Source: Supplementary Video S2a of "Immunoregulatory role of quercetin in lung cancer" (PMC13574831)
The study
The authors test what quercetin, a plant flavonoid, does to lung cancer cells and in mouse lung tumour models. In culture they look at cell number, cell cycle genes, surface markers, oxidative stress and migration.

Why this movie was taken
It is one of three repeats of the quercetin-treated condition in a wound healing (scratch) assay; separate videos show A549 controls and the H520 cell line. A549 human lung adenocarcinoma cells were grown in a 24-well plate, treated with mitomycin C for one hour (a drug generally used to limit cell division), scratched once with a 100 µl pipette tip, washed, and given medium with 50 µM quercetin just before filming. Single panel, phase contrast, greyscale, no fluorescent marker. The cell-free band is the scratch gap, with cell layers on both sides. One image every 20 min for about 20 h (62 frames); no clock or scale bar is printed. The condition is known from the caption only, not from a label in the frames.

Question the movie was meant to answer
How do the cells at the edges and the gap between them behave over about 20 h in the presence of quercetin?

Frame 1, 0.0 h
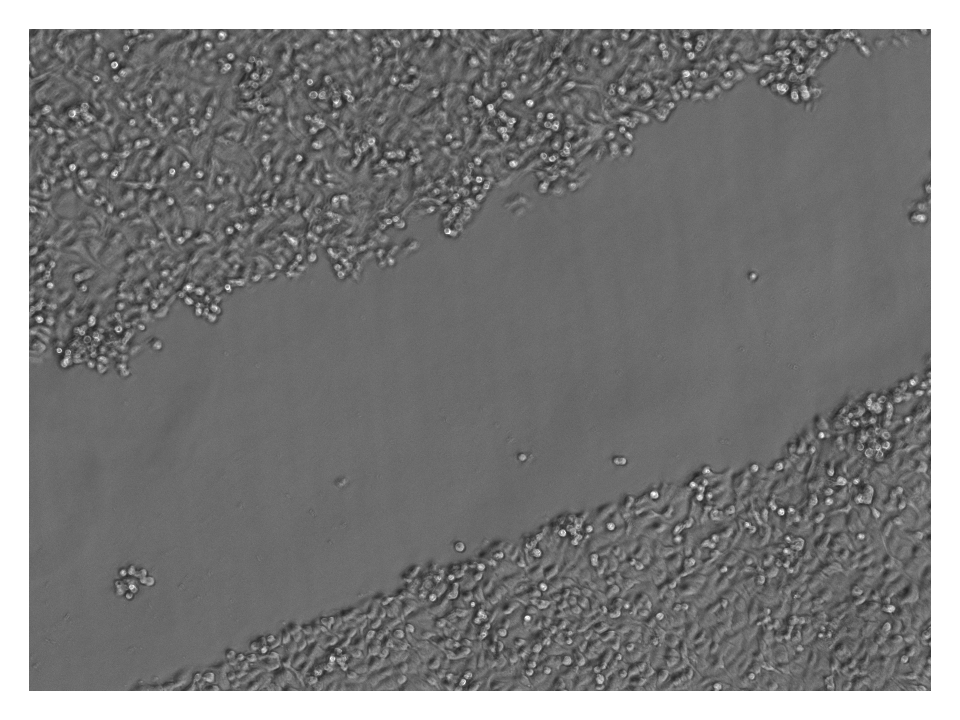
Two sheets of A549 lung adenocarcinoma cells face each other across a strip of bare plastic that the pipette tip has just cleared. Losing neighbours on one side normally prompts edge cells to polarise. In other scratch assays, Rac-driven actin assembly pushes lamellipodia into the open space, integrins grip the substrate, myosin pulls the cell body forward, and cells behind follow through their junctions or move out singly, since A549 cells are only partly epithelial. Mitomycin C crosslinks DNA and so should limit division, leaving spreading and migration as the main ways to close the gap. The experiment asks how far these proceed in 50 µM quercetin, a flavonoid reported to inhibit several kinases, including PI3K.

The cells have not yet visibly responded. Both margins are ragged and lined with rounded, phase-bright cells, some piled into clumps where the tip probably pushed torn sheet aside, and no broad lamellipodia reach into the gap. Behind them the layer is dense, with flattened and elongated cells beneath many round ones, which could be loosely attached, dying or mitotic; phase contrast alone cannot say. A few single cells and a small cluster left in the gap are probably dislodged survivors or debris that may reattach. Quercetin has had little time to act, so this is essentially the wounded baseline.

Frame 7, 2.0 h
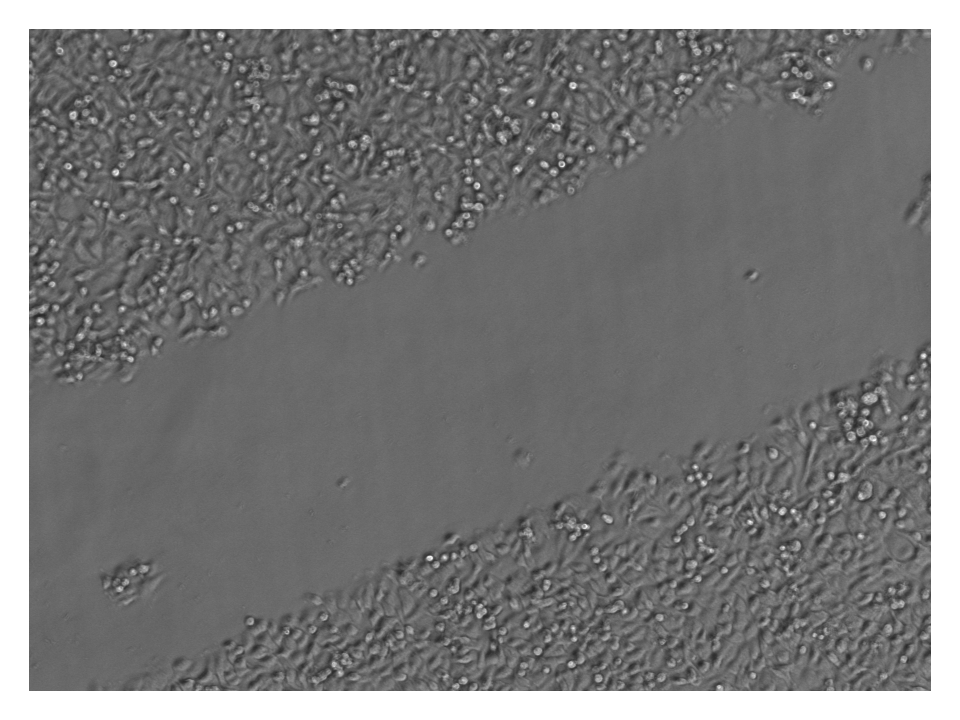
The edge cells have begun wound closure by reattaching and spreading onto the bare plastic. Both margins lose much of their rim of round, phase-bright cells within about the first hour, and flatter cells with low, blurred fronts take their place; a focus shift in the first 20 minutes adds to the dimming, but the gap itself shrinks steadily, by just under a tenth of its area. The margins creep forward mostly as connected sheets. Integrin adhesion and Rac/Arp2/3-driven protrusion probably power this, with the early gain owing more to cells spreading than to whole-cell migration.

Stranded cells show that some of the material in the gap was alive: the isolated cluster flattens and widens at its rim, and a bright pair near the lower margin flattens by 0.3 h and is later met by the advancing sheet. Another single cell stays compact. The larger marginal clumps remain rounded on top. So 50 µM quercetin does not abolish early attachment or spreading; whether it slows them needs the control.

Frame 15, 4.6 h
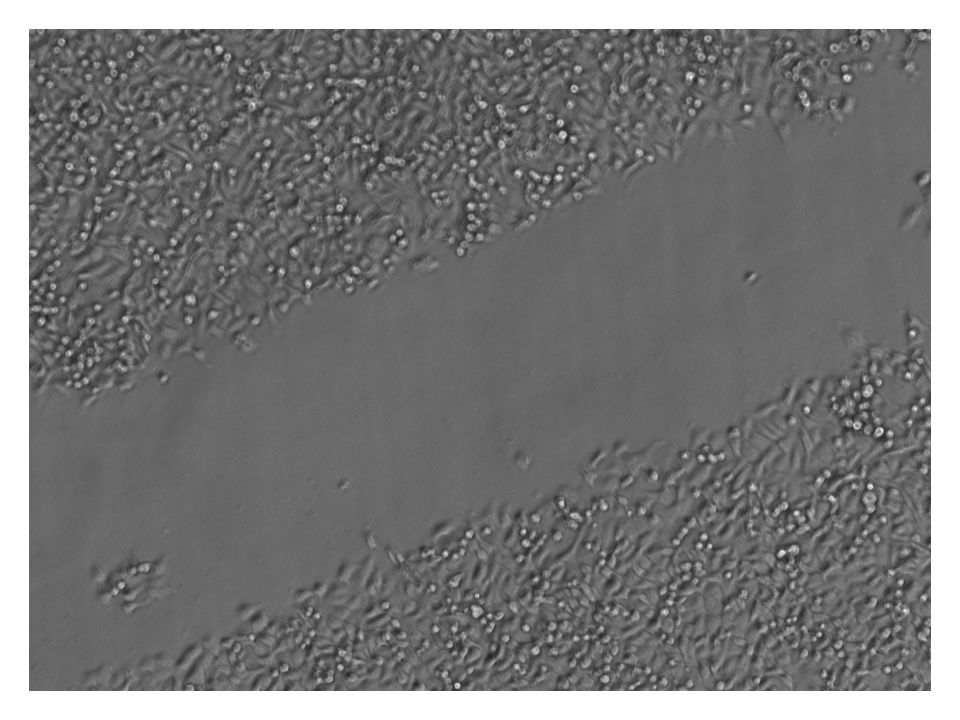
The margin cells have moved from spreading to migrating, and both sheets keep advancing slowly and unevenly, so the gap narrows only modestly. At the lower margin, elongated cells push ahead as small tongues by 4.3–4.6 h, and cells behind them lengthen, many pointing toward the gap, with more space between them. That suggests leaders pull the sheet and followers stretch as crowding eases, probably through Rac-driven protrusion and actomyosin traction carried across cell junctions. At the upper margin, flat cells spread out beside the persistent clump, and one rounded cell edges just ahead of the sheet from about 3 h without flattening much, so advance is not strictly collective.

The stranded island extends tapered processes outward on several sides, so its cells can polarise without a sheet behind them. The lone compact cell still does not spread. Round cells remain abundant within the layers; slight focus drift makes any rise uncertain. Quercetin clearly permits directed protrusion at this stage, though any slowing cannot be judged without the control.

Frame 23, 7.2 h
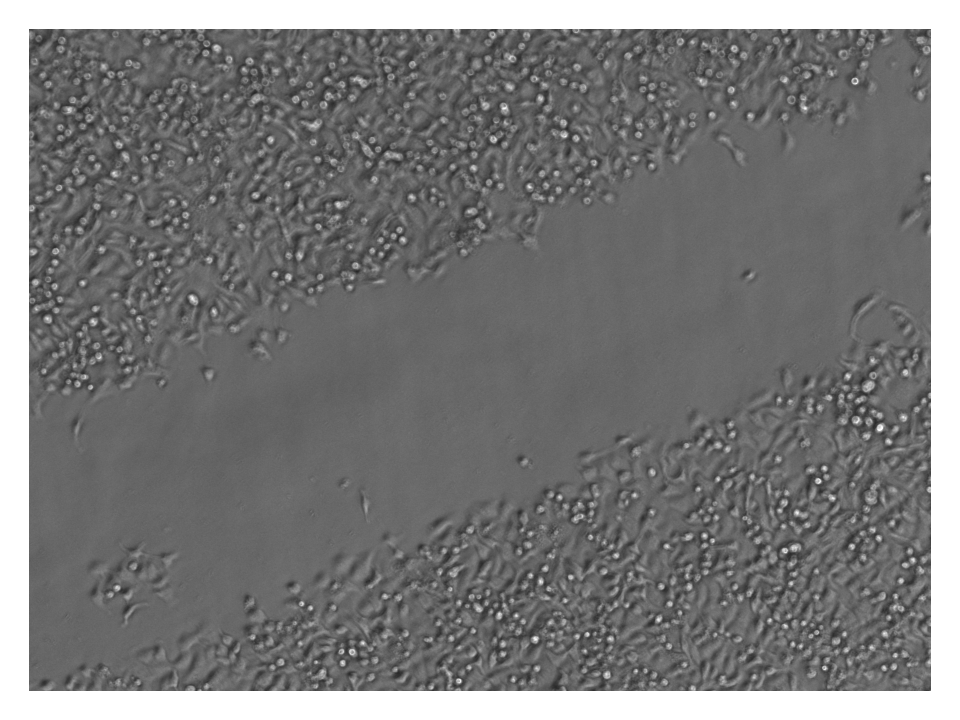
Single cells are now leaving the sheets, so gap entry is becoming partly individual while both connected fronts still creep forward only slightly. A spindle-shaped cell separates from a tongue on the lower margin by about 5.6 h. Elongated cells later extend from or leave the upper margin, and two long, curved cells reach out beside the large lower clump. Probably, leader traction exceeds the strength of their cell-cell junctions, as expected for partly mesenchymal A549 cells, and tails then release as adhesions turn over.

Protrusion is not always sustained: one tapered cell at the upper margin pulls free, then contracts to a compact body between 6.2 and 6.6 h. The stranded island loosens into separate, branched cells, suggesting weakening contacts there too.

More round, bright cells stand out in both layers, including a new group behind the upper margin. Rounding through stress, death or residual mitosis could explain this, although focus may contribute. Quercetin still permits polarity and detachment, but the detached cells travel only short distances.

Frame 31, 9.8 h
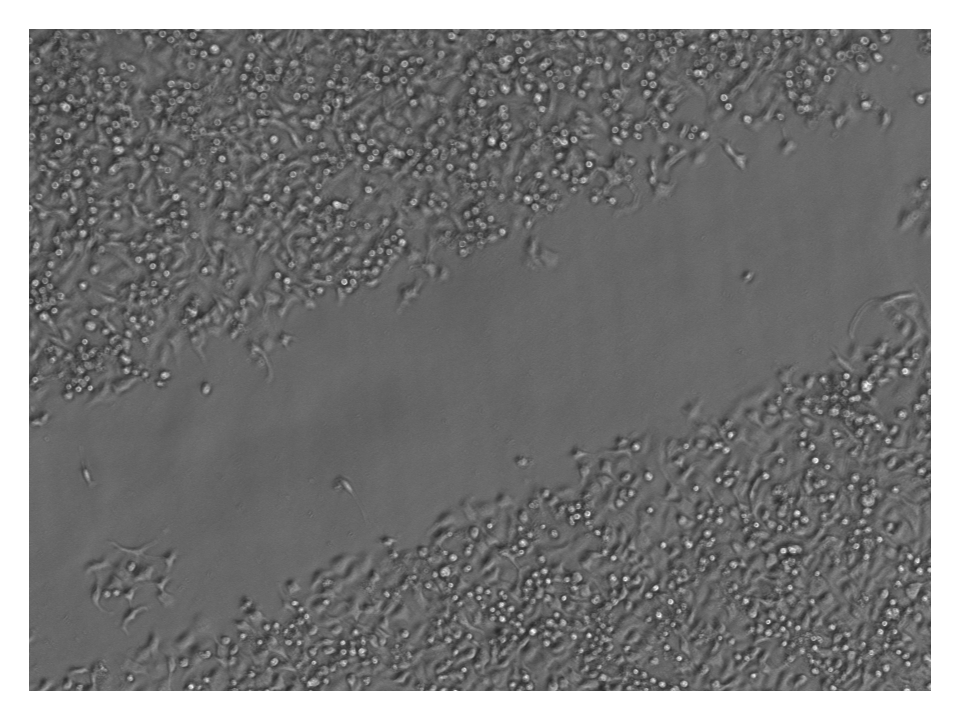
Gap entry is shifting further toward loosely joined cells and singles, while neither connected front gains much ground. Along the upper margin, short files and small groups stretch ahead of the rounded-cell clusters from about 8.2 h, and a flat cell pulls away from the rim, leaving open substrate behind it. Pioneers are probably outrunning followers as junctions yield, so the front becomes more ragged without filling much of the gap.

The two detached spindle cells show that motility persists without a sheet. The one from the upper side moves deeper into the gap. The one from the lower side covers only about half that distance, to where a small compact body lay, still trailing a long thin tail. Slow rear release, which depends on myosin contraction and adhesion turnover, may limit its speed.

The island cells extend longer processes but stay near one another, and the lone compact cell remains unspread. Quercetin therefore leaves polarity and crawling intact, although net closure is slow; only the control can show whether quercetin causes that.

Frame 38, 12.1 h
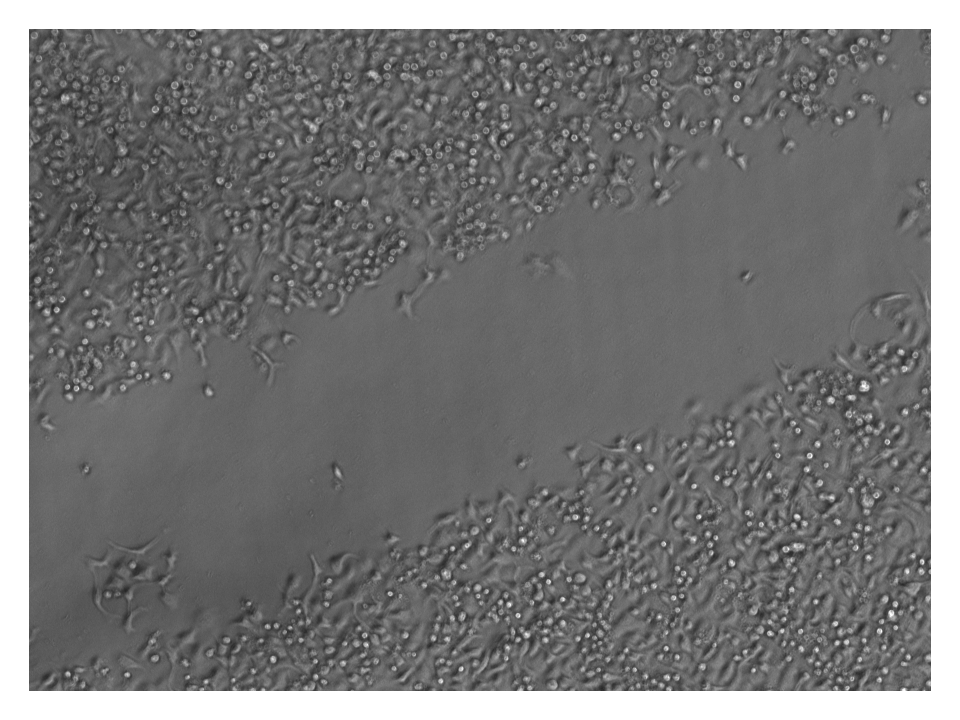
Closure has slowed to a creep, only about 1–1.5% of the starting gap per hour, because protrusion is not becoming sustained travel, and the two lone cells fail in different ways. The one from the upper side drops its spindle shape by 10.2 h and stays small and compact for the next two hours without dividing. It has probably lost adhesion or is dying, though it may only be pausing. The tailed cell loses its long tail between 10.5 and 11.1 h, shortens, then elongates again by 11.8 h after only a small advance. This fits the earlier idea that slow rear release limits its speed, with myosin contraction probably freeing the tail before the front re-forms.

The sheets still produce leaders. A tapered cell rises from the lower margin from about 11 h, and a short file from the upper margin stretches further while keeping contact behind. The flat cell ahead of that margin thins and spreads, gaining area more than distance. The island keeps its branched shape almost in place. Polarity thus persists in quercetin, but persistence is poor.

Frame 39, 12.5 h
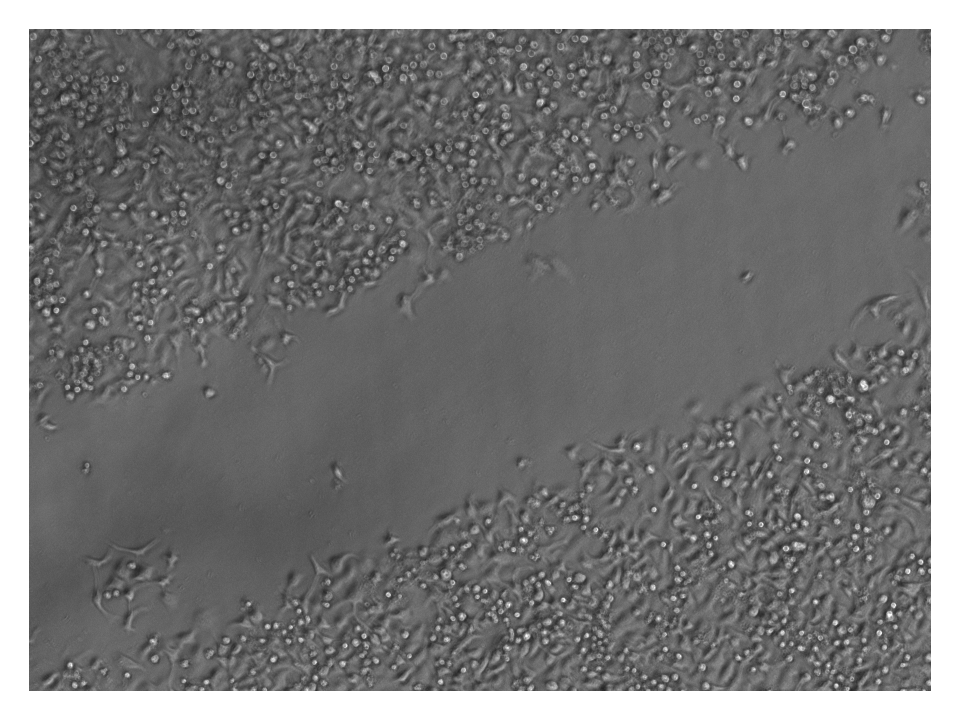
Closure remains stalled over these 20 minutes, with neither sheet front gaining measurable ground and the spindle cell in the gap holding its place. The pause is not a loss of polarity. The tapered leader on the lower margin stays anchored in the sheet while its tip broadens slightly, probably by local actin-driven spreading, but its body does not follow. The branched cells at the upper margin and in the stranded island also keep their processes almost unmoved, so adhesion persists without net travel.

The small compact cell in the gap nearest the island now looks two-lobed. Blebbing, early fragmentation or a late division could each do this, and one frame cannot separate them. The rounded cells in the clump on the upper margin nearby look more numerous and tightly packed, perhaps because loosely attached cells have settled there, though a focus change could contribute. Neither change yet shows quercetin toxicity.

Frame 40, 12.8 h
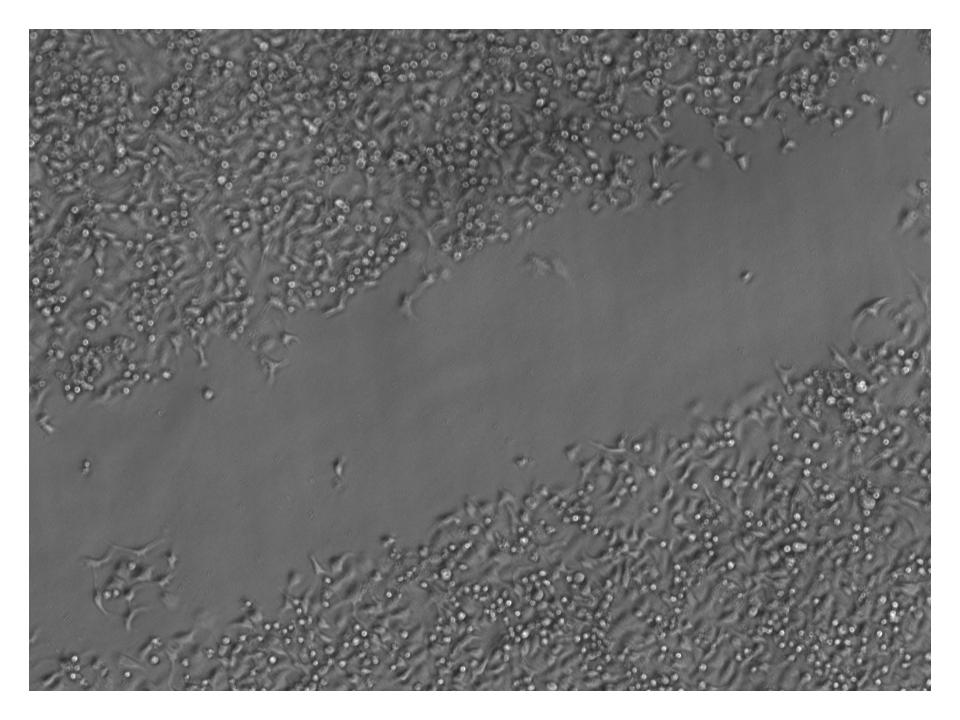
Closure stays stalled, but the lone spindle cell in the gap is completing a small step. It draws slightly away from the granular body near its rear, shortens its trailing side and points a forked front further into the open space. This resembles the crawling cycle in which new adhesions hold at the front while the rear retracts, probably through Rac-driven protrusion followed by myosin contraction. Its gain is less than a cell length, consistent with motile but poorly persistent cells.

Elsewhere, cells change shape more than position. One outer island cell reaches slightly further along the substrate while its body stays put, and the branched cell ahead of the upper margin shifts only slightly. The broadened tip on the lower leader has not become an advance.

The compact cell remains two-lobed, without two daughters separating and flattening, so division gains no support; blebbing or early death remains possible. The upper clump shows no clear further accumulation of rounded cells.

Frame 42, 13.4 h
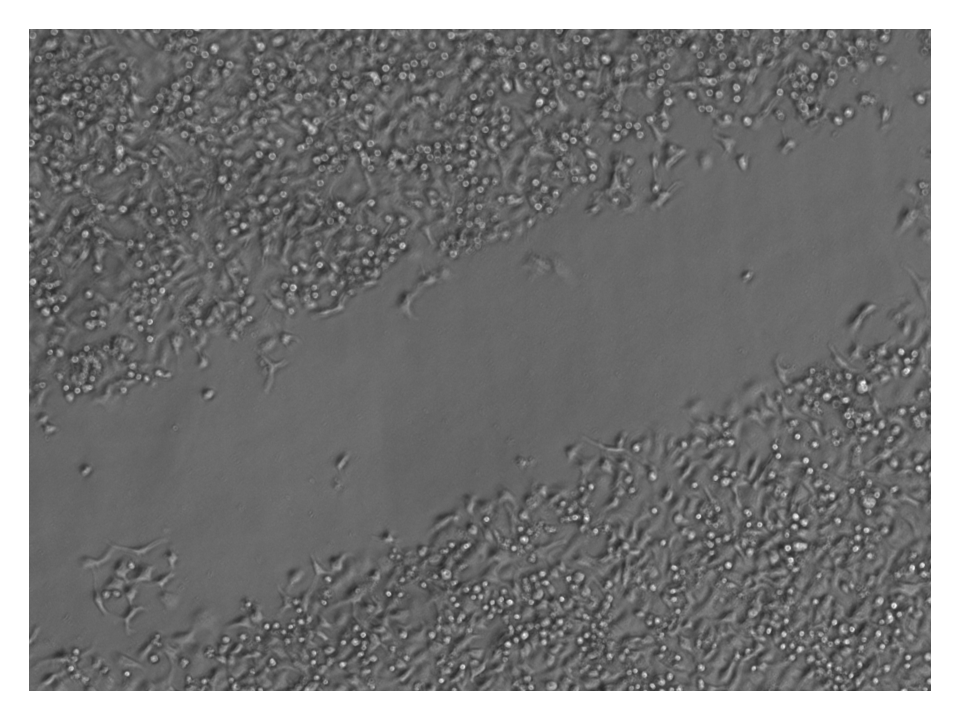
Retraction now outweighs protrusion in several leading cells, so closure stays stalled. The lone spindle cell draws in its forked front and becomes short and compact by 13.4 h, having moved only slightly further from the granular body, which it now leaves clearly behind. Its last step therefore ended in contraction rather than a new extension, probably because front adhesions failed to mature while myosin kept pulling. One of the long curved cells beside the large lower clump also shortens and thickens, and a tapered cell at the far end of the upper margin draws in. Near that clump, other tapered cells stay extended, so the retraction is local and does not suggest a uniform, sudden drug effect.

The compact cell near the island is a single body again. That argues against division and fragmentation, and fits a transient bleb or reorientation of a weakly attached cell. Island cells and both sheet fronts hold their places.

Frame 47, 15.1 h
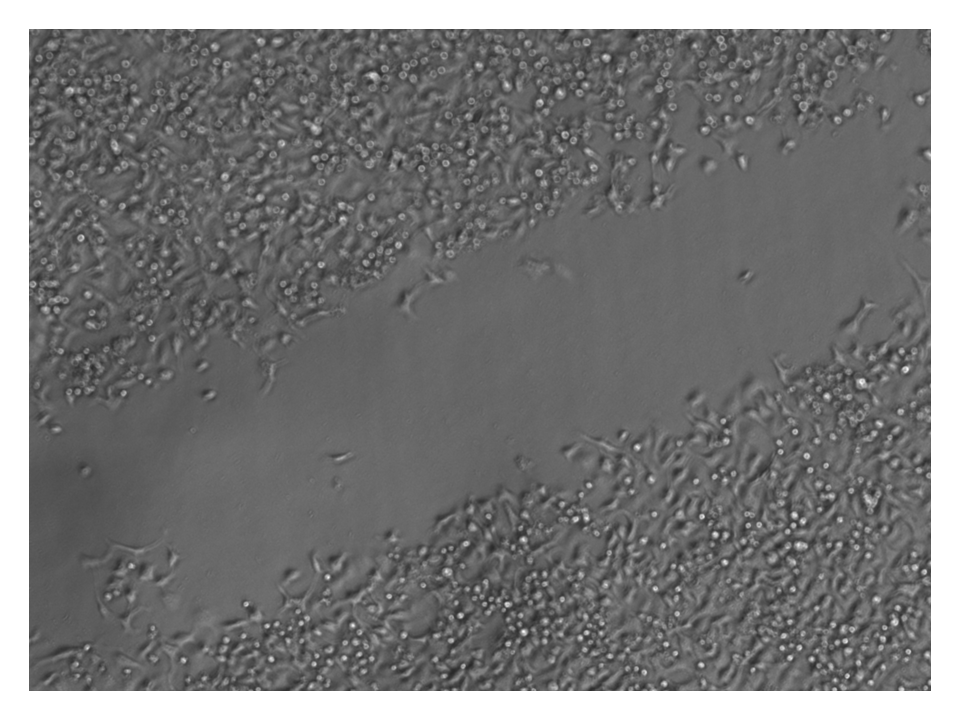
The cells that had drawn in are polarising again, so the last retraction was a reversible phase of stop-and-go crawling, not lasting collapse. The lone spindle cell stays short until about 14.1 h, then lengthens by 14.4–14.8 h on a new axis, now lying more along the gap than across it. A front probably re-formed on another side once contraction eased, but the cell travels little. The shortened curved cell beside the large lower clump also stretches out again.

Direction limits closure too: a cell rimming the upper clump lengthens mostly along the margin, and the lower leader changes shape while its base stays in the sheet. Nearby on the upper side, a tapered edge cell rounds into a compact body just off the margin by 14.4 h, suggesting weakened adhesion or early death.

The island and both fronts barely move. Cells in quercetin can still rebuild polarity, but not convert it into steady, inward migration.

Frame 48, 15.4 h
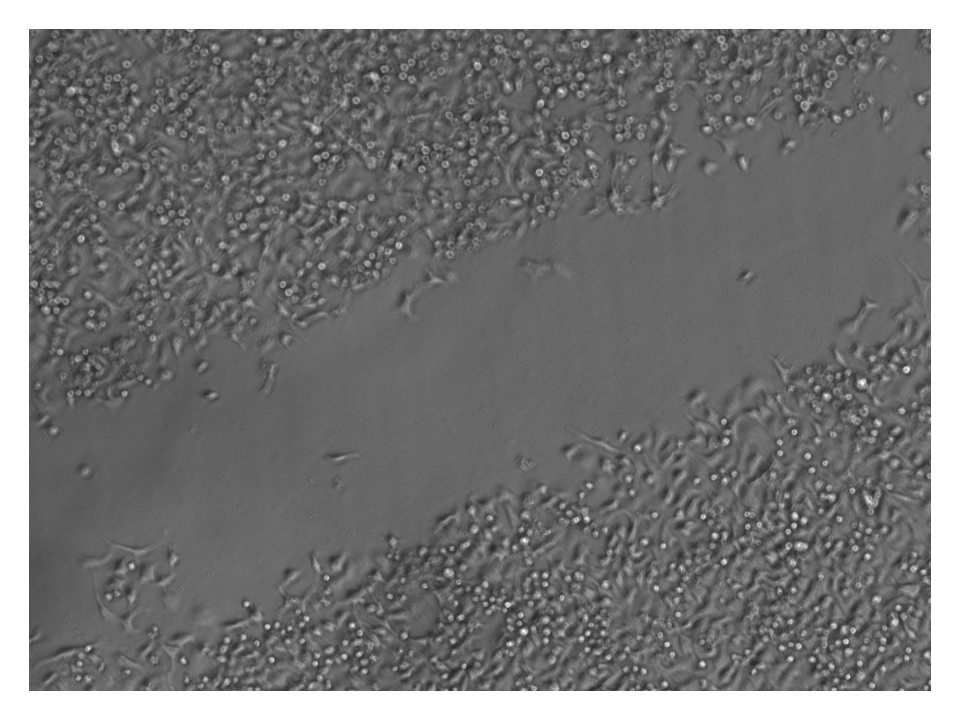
Individual cells are still re-extending, but closure does not resume over these 20 minutes. The lone spindle cell keeps elongating and becomes longer and thinner, while its centre stays almost where it was. Both ends appear to reach outward, along the gap. Protrusion at opposing ends with no dominant front would put the cell in a tug-of-war, stretching it without moving it; weak front-rear polarity or a rear still held by adhesions could each produce this.

At the lower margin, a long cell also reaches slightly further over bare substrate with its base still in the sheet. Closer to the island, a branched margin cell draws in the arm that had run between its neighbours, so extension and retraction still coexist along the same edge. Island cells and the compact cells off the upper margin hold their places, and the latter show no spreading or fragmentation. Shape change continues in quercetin without net advance.

